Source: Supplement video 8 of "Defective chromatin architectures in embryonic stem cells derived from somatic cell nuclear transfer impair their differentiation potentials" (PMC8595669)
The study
The authors compare mouse embryonic stem cells (ESCs) derived from cloned (nuclear transfer) blastocysts with ESCs from fertilized blastocysts, looking at chromatin accessibility, 3D genome organization and differentiation. They also overexpress one gene, Msc, in fertilized ESCs to test its effect on differentiation.

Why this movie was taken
It belongs to the Msc overexpression experiment and shows the control. F40 is a female ESC line from a fertilized embryo (C57BL/6 x DBA/2), here carrying the empty vector. The cells were differentiated as embryoid bodies (EBs) and filmed on day 10. Spontaneously contracting cells, which are cardiomyocytes developed from mesoderm, can be looked for in EBs after 7-12 days. Single panel, apparently transmitted light, with no fluorescent marker mentioned; one EB nearly fills the field. The printed scale bar reads "100 像素" (100 pixels), so it gives no physical size. Frame interval and duration are not stated.

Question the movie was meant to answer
Does a day 10 EB from empty-vector control cells contract spontaneously or not, and if so, where and how regularly?

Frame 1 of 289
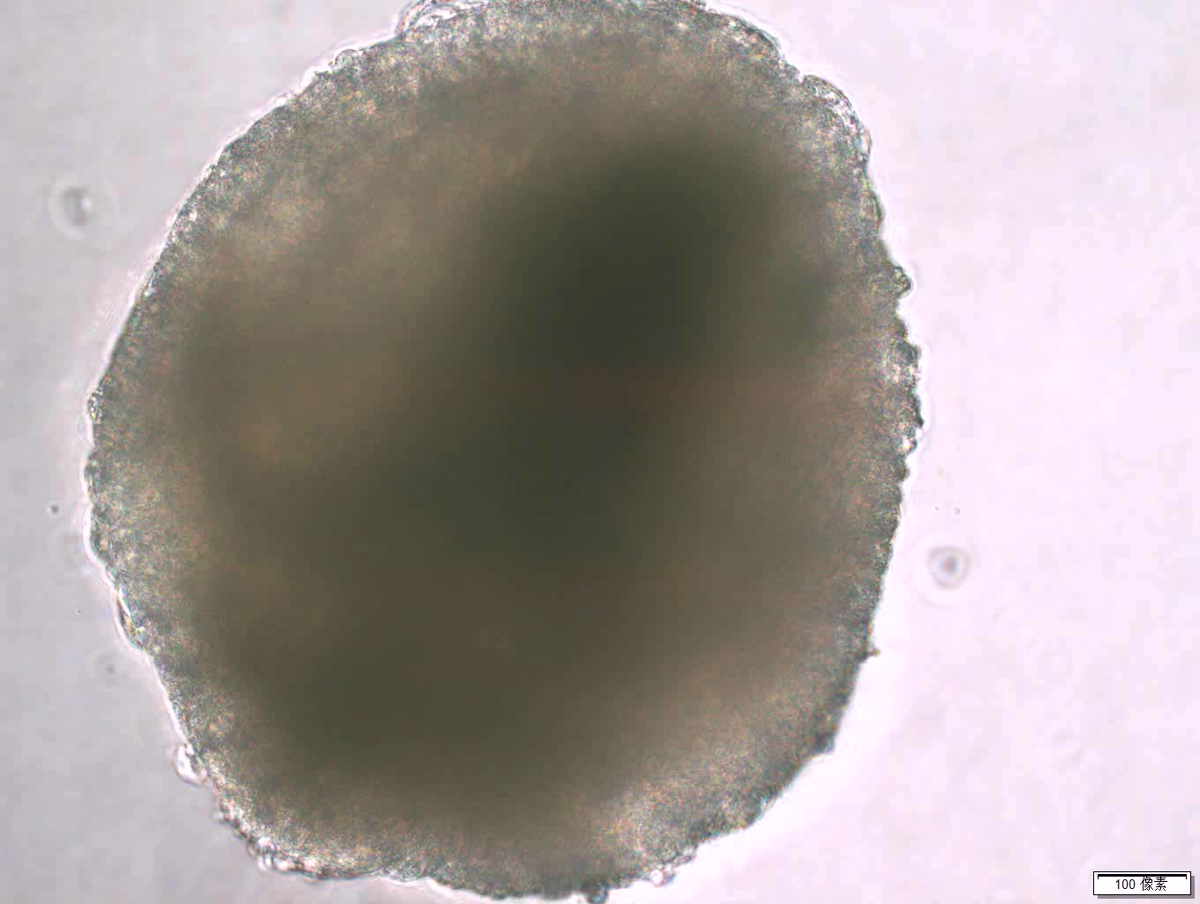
By day 10 these fertilized-embryo ESCs, carrying only the empty vector, have built a compact multicellular embryoid body. Most of its tissue is too thick to see through: light passes a thin granular rim, while the interior is dark, probably because cells are densely packed and perhaps because some at the core have died, which this contrast cannot separate. The rim is continuous and closely packed, with only a few rounded cells or blebs protruding, so the aggregate looks intact. In other EBs the outer layer is often primitive endoderm-like, but nothing here identifies cell type.

In EBs generally, some inner cells pass through a mesoderm state and become cardiomyocytes. Pacemaker-like cells depolarize spontaneously, calcium enters and triggers further release from the sarcoplasmic reticulum, and actin–myosin sarcomeres shorten; gap junctions spread the excitation so that a patch beats together and tugs on its non-muscle neighbours. The movie asks whether this vector control has reached that functional stage, giving the baseline for judging Msc overexpression.

A single frame cannot show beating. The test will be repeated, local inward pulls of the rim or shifts of inner tissue that recoil, as opposed to the whole body drifting with the medium.

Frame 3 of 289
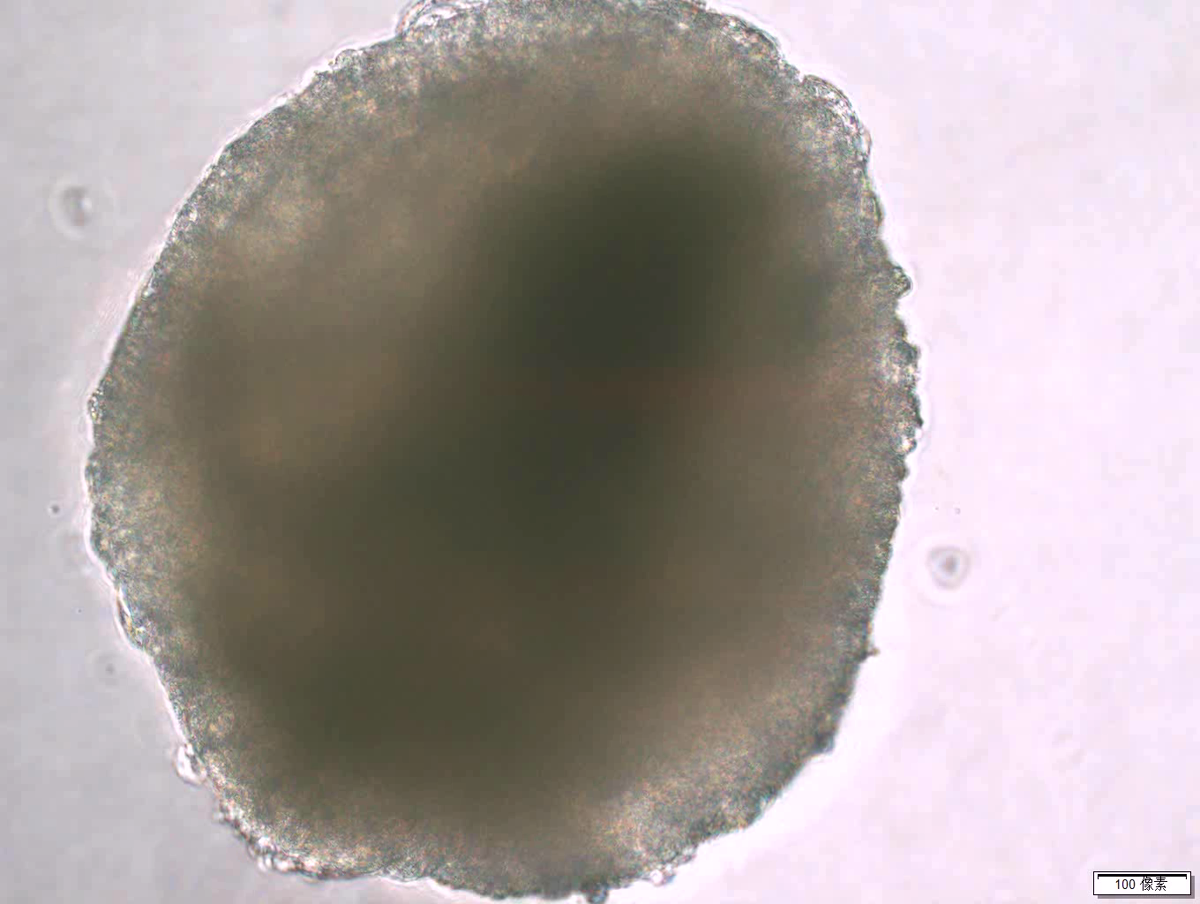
The embryoid body is almost at rest over these two frame steps, but it is still settling very slightly. Its rim shifts by about half a thousandth of the body's width: the flank with the pointed protrusion and the pole nearest the darkest core ease outward or back along their own directions, and the opposite flank creeps inward. Particles in the medium hardly move, so this is not drift of the whole field. The small protruding cells and blebs keep their places relative to their neighbours.

This says little yet about whether cardiomyocytes are present. The settling could be the tail of a relaxation after a beat that ended before the recording began, or just slow passive adjustment of soft tissue. In beating EBs generally, muscle rests between beats while pacemaker-like cells slowly depolarize toward threshold, so these frames could fall within such a pause. That this control EB has no working contractile patch remains open until a longer stretch has been seen.

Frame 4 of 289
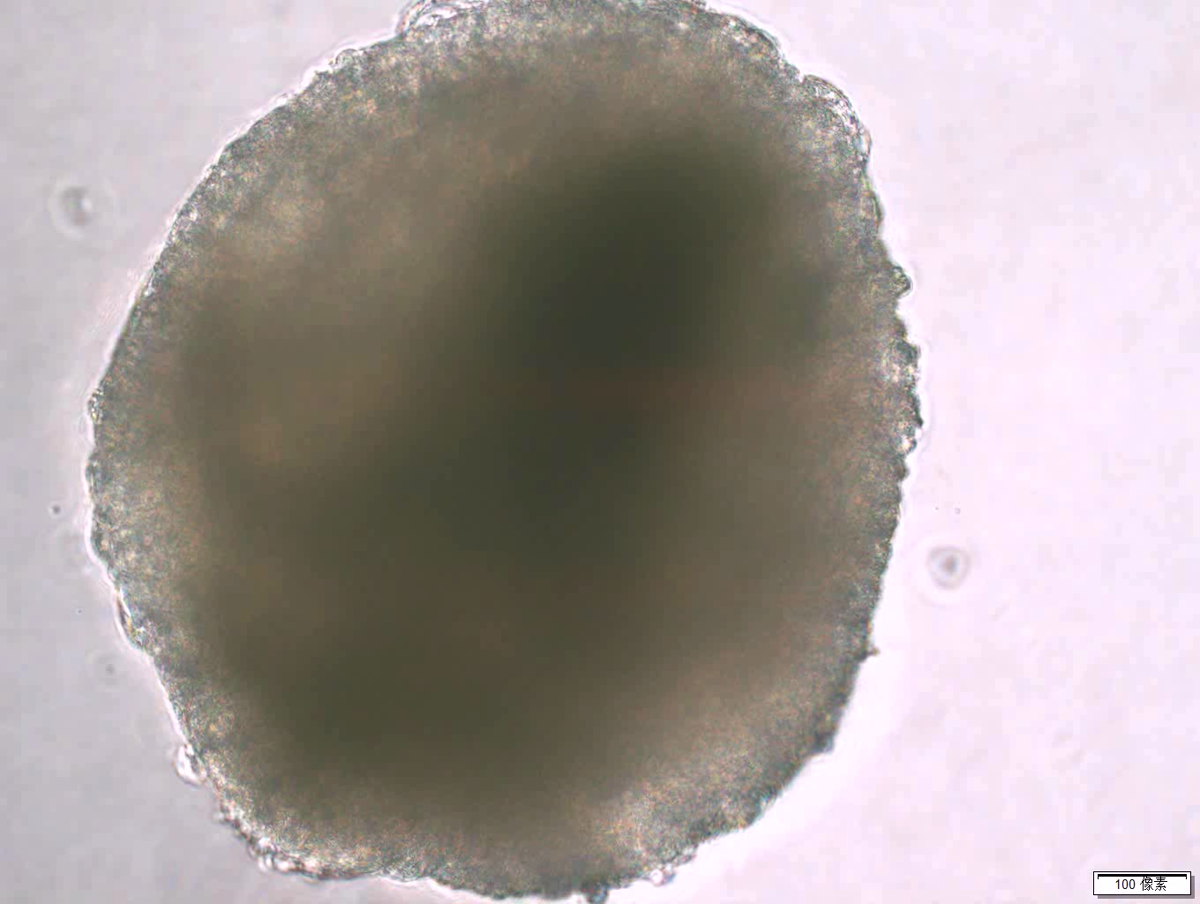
The embryoid body has come to rest by this frame. The flank with the pointed protrusion neither dents inward nor bulges out, its small protruding cells keep their positions, and the granular tissue beneath shows no coordinated shift. Only the opposite flank still creeps inward, by about half a thousandth of the body's width, which finishes the settling seen in the frames before and is far too slight and slow to call a muscle twitch.

A contracting patch of cardiomyocytes would probably drag neighbouring cells quickly in one direction and then let them recoil, and no such displacement is seen in this step. The observation is still too short to separate a pause between beats from the absence of a working contractile patch in this vector control.

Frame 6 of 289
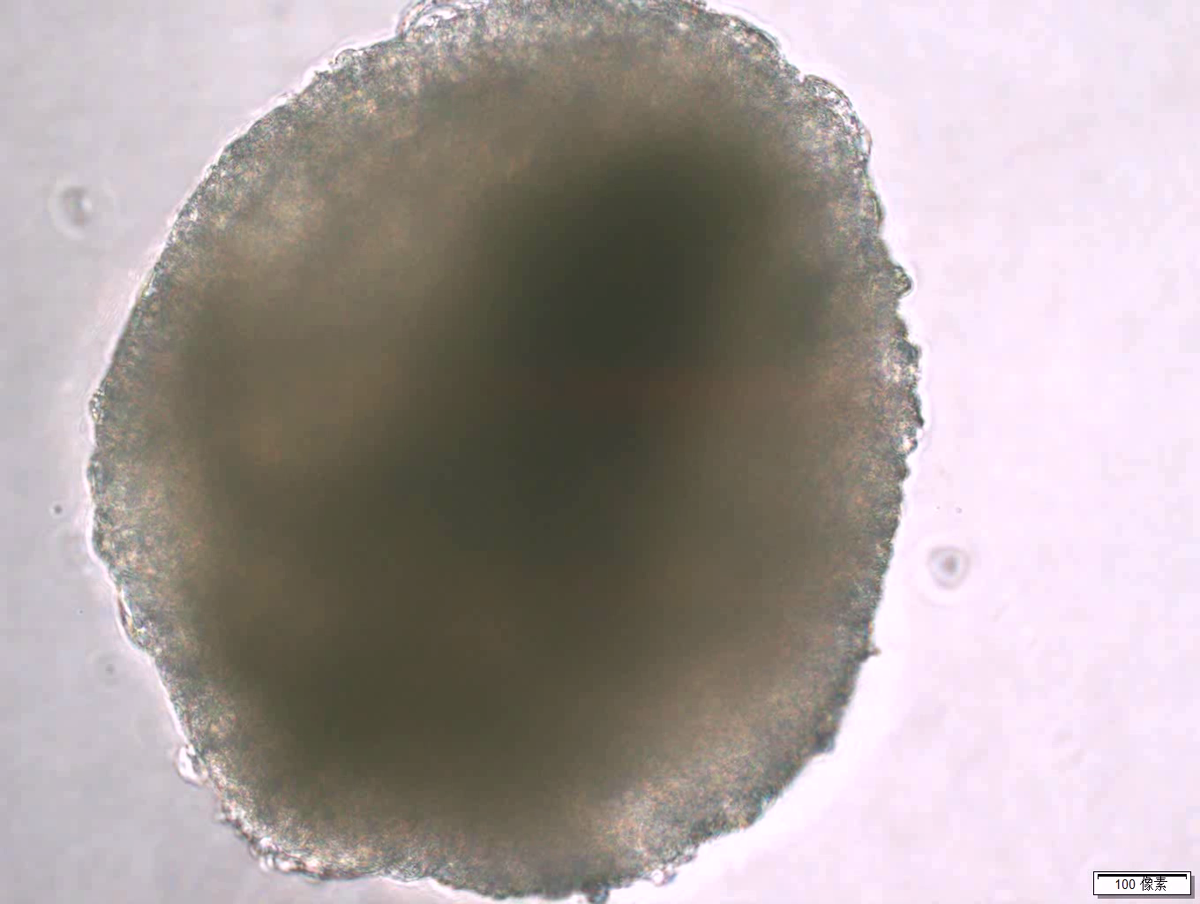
The embryoid body begins to contract between frames 5 and 6. The flank opposite the pointed protrusion moves inward by about 0.15% of the body's width, the pole nearest the darkest core dips inward by less, and the protrusion's own flank is pushed outward by about as much. Particles in the medium stay in place, so the tissue itself is moving. The displacement is tiny, which is why the outline looks unchanged at a glance.

One side moving in while the far side moves out means the aggregate is being pulled as a mostly solid body toward the protrusion's side, with some shortening added, rather than squeezed evenly toward its centre. The sudden start after rest is what a patch of cardiomyocytes would produce when excitation triggers calcium entry and sarcomere shortening, with coupled neighbours passively carried along. No marker identifies the cells, and whether the tissue recoils and repeats the movement will decide if this is a beat.

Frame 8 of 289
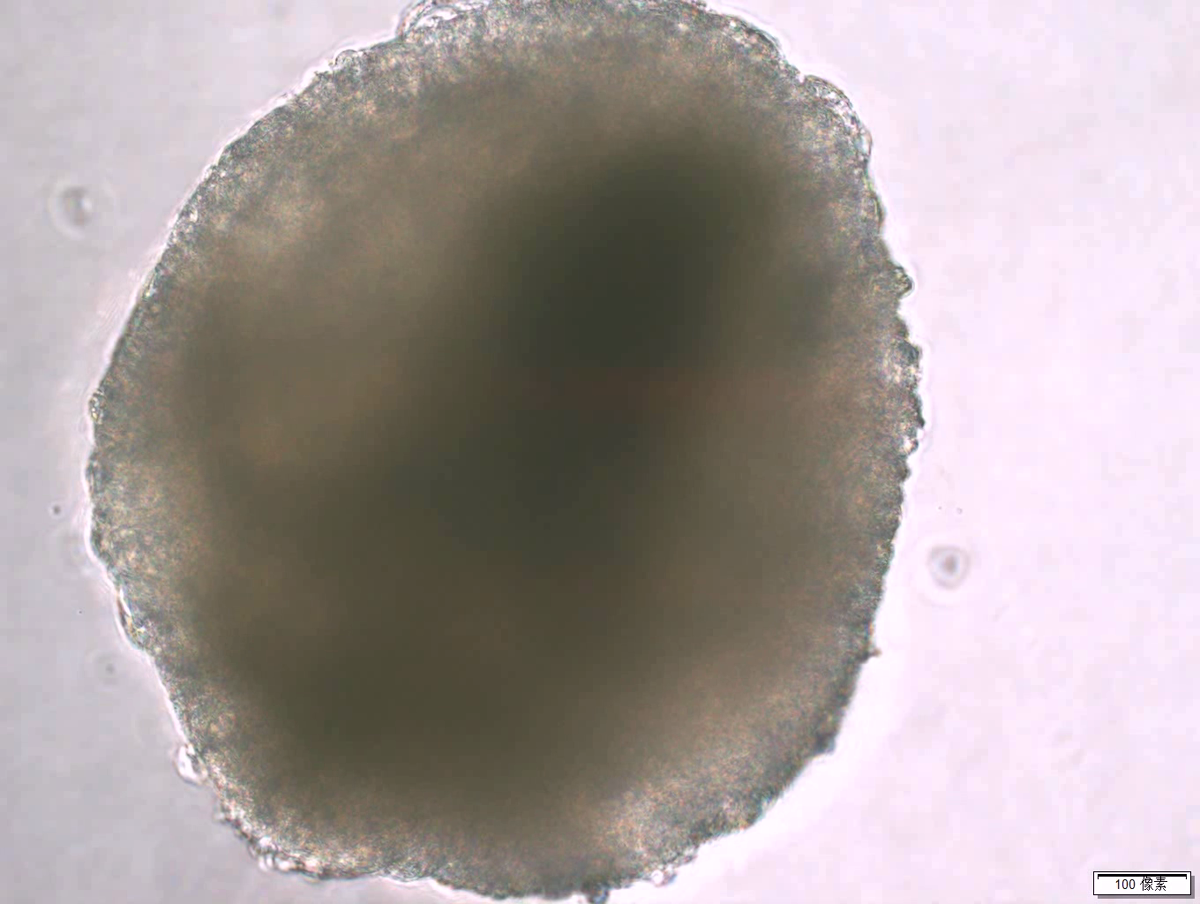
The embryoid body completes its contraction at frame 7 and is recoiling by frame 8, which makes this the first beat of the recording. At the peak, the protrusion's flank has moved outward and the pole nearest the darkest core inward, each by about 0.3% of the body's width, while the opposite flank has moved inward by about 0.2%. Nearby particles in the medium do not follow. One frame later the opposite flank is already back, but the protrusion's flank and the pole have recovered only about a third of their displacement.

The fast pull and slower release fit a cardiomyocyte twitch: calcium rises and sarcomeres shorten together, then calcium is cleared and the stretched non-muscle tissue springs back. The flank that recoils first may lie closer to tissue that is excited and relaxes early, or may simply be more elastic; the frames cannot separate electrical spread from passive mechanics. The surface cells and blebs keep their neighbours, so they are carried by the beat and need not be contracting themselves.

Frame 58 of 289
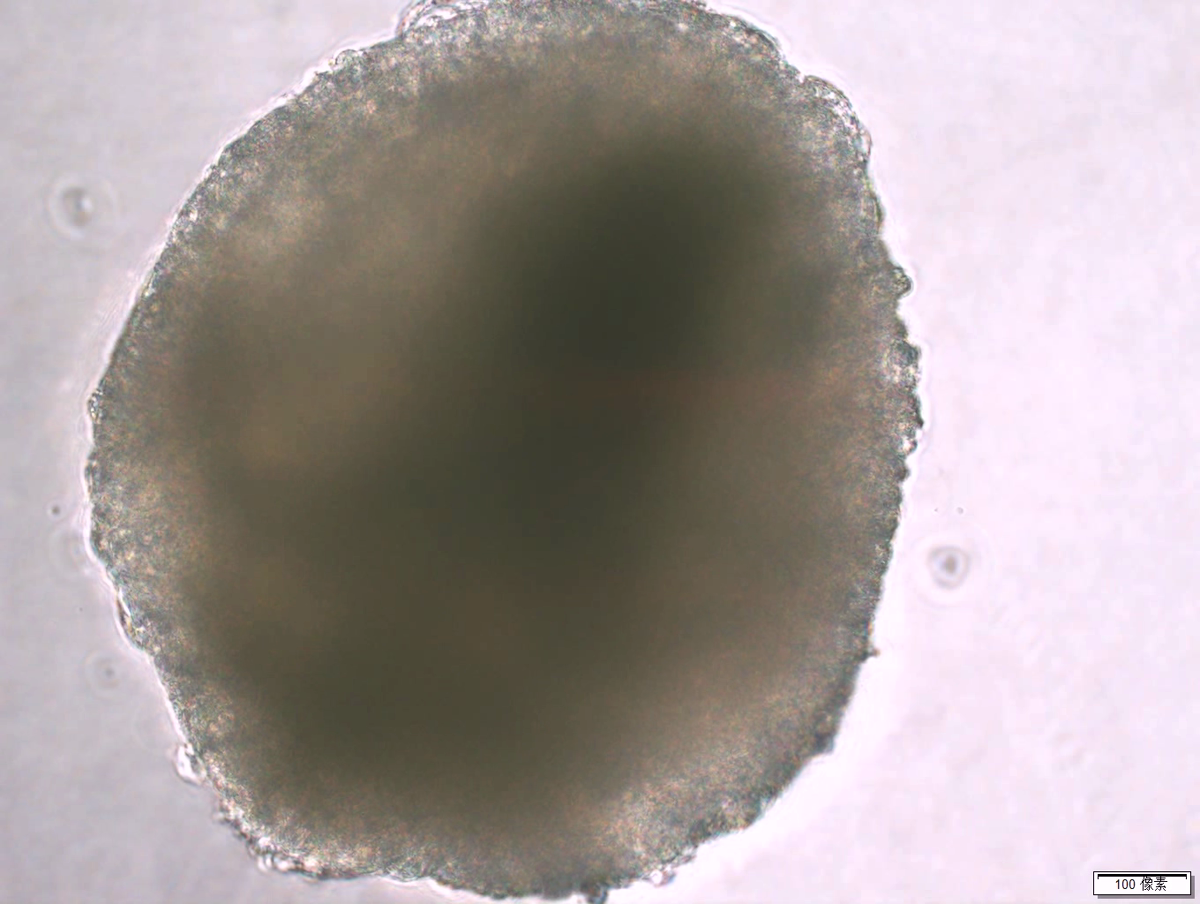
The embryoid body is beating rhythmically: seven more contractions follow by frame 58, peaking about every seven frames. Each repeats the first, with the flank opposite the protrusion and the pole nearest the darkest core moving inward and the protrusion's flank outward. The latest one peaks at frame 56, and frame 58 catches its end, when the protrusion's flank is nearly back at rest and the opposite flank has recoiled slightly past its resting position.

Movement this regular and repeatable, with the surrounding particles still, points to one dominant pacemaker site driving a coupled patch of cardiomyocytes, rather than independent cells twitching out of step. In mouse EBs generally, contractile cardiac areas develop within about 10 days of culture (PMC10339090), so this timing is expected. Between beats the opposite flank creeps slowly inward after its overshoot, probably elastic recovery of soft tissue. The resting outline returns after every beat, so the contractions cause no lasting compaction.

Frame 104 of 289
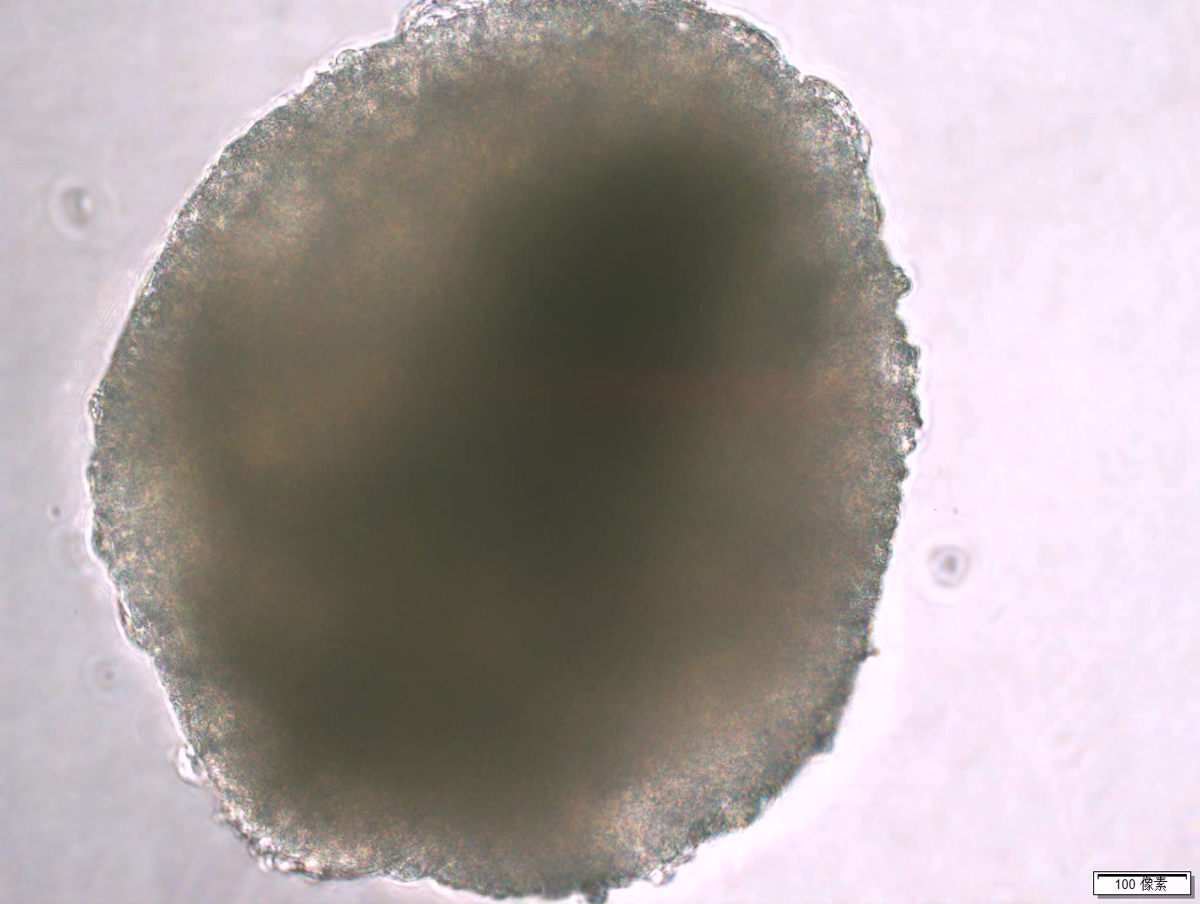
The embryoid body keeps its rhythm through frame 104, with six more beats since frame 58 at the same spacing of about seven frames. The last one peaks at frame 98, and frame 104 falls in the pause after it: the flank with the pointed protrusion is back at its resting position, while the opposite flank has begun its slow inward creep. The outline at rest therefore matches frame 58 even though the tissue has been pulled and released several times in between.

The direction of movement does not change from beat to beat, which suggests that the same patch contracts each time and that its coupling to the neighbouring tissue is stable. Some beats look weaker here, such as the one near frame 72, but repeated frames in the recording coincide with it, so a missed peak is a likelier explanation than a failing twitch.

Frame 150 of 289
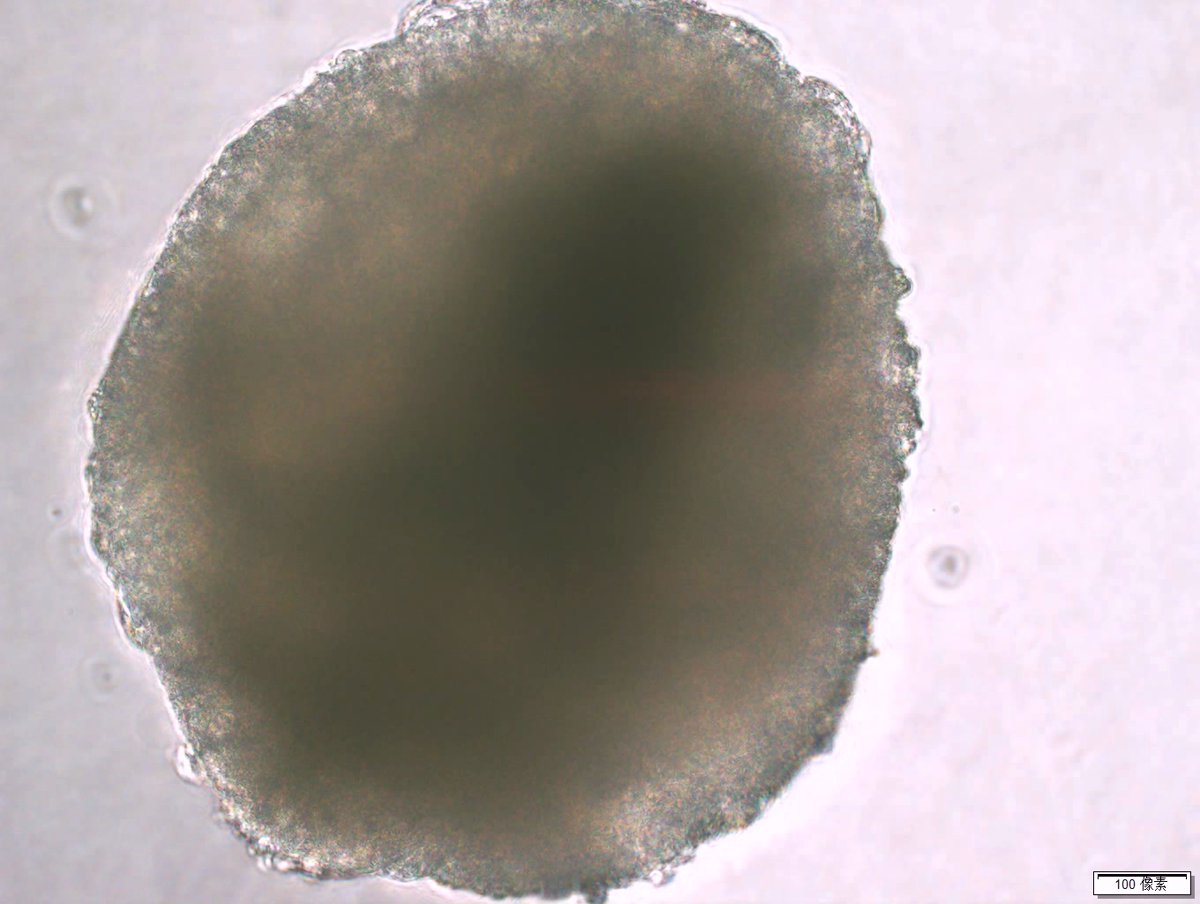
The embryoid body is still beating just past the midpoint of the recording, with seven more contractions since frame 104. The latest peaks at frame 149, moving the protrusion's flank outward by about a quarter of a percent of the body's width, and by frame 150 that flank is nearly back at rest while the opposite flank has already overshot outward. The amplitude is close to that of the first beats, so there is no sign of fatigue.

The beats arise without any stimulus visible in the movie and stay about seven frames apart, as expected when pacemaker-like cells reach threshold on their own and excitation crosses gap junctions to the rest of the patch. This vector control has therefore gone beyond forming mesoderm: some of its cells, probably cardiomyocytes, have working contractile machinery and enough coupling to move the whole aggregate. What remains hidden is their number and their exact place within the thick tissue.

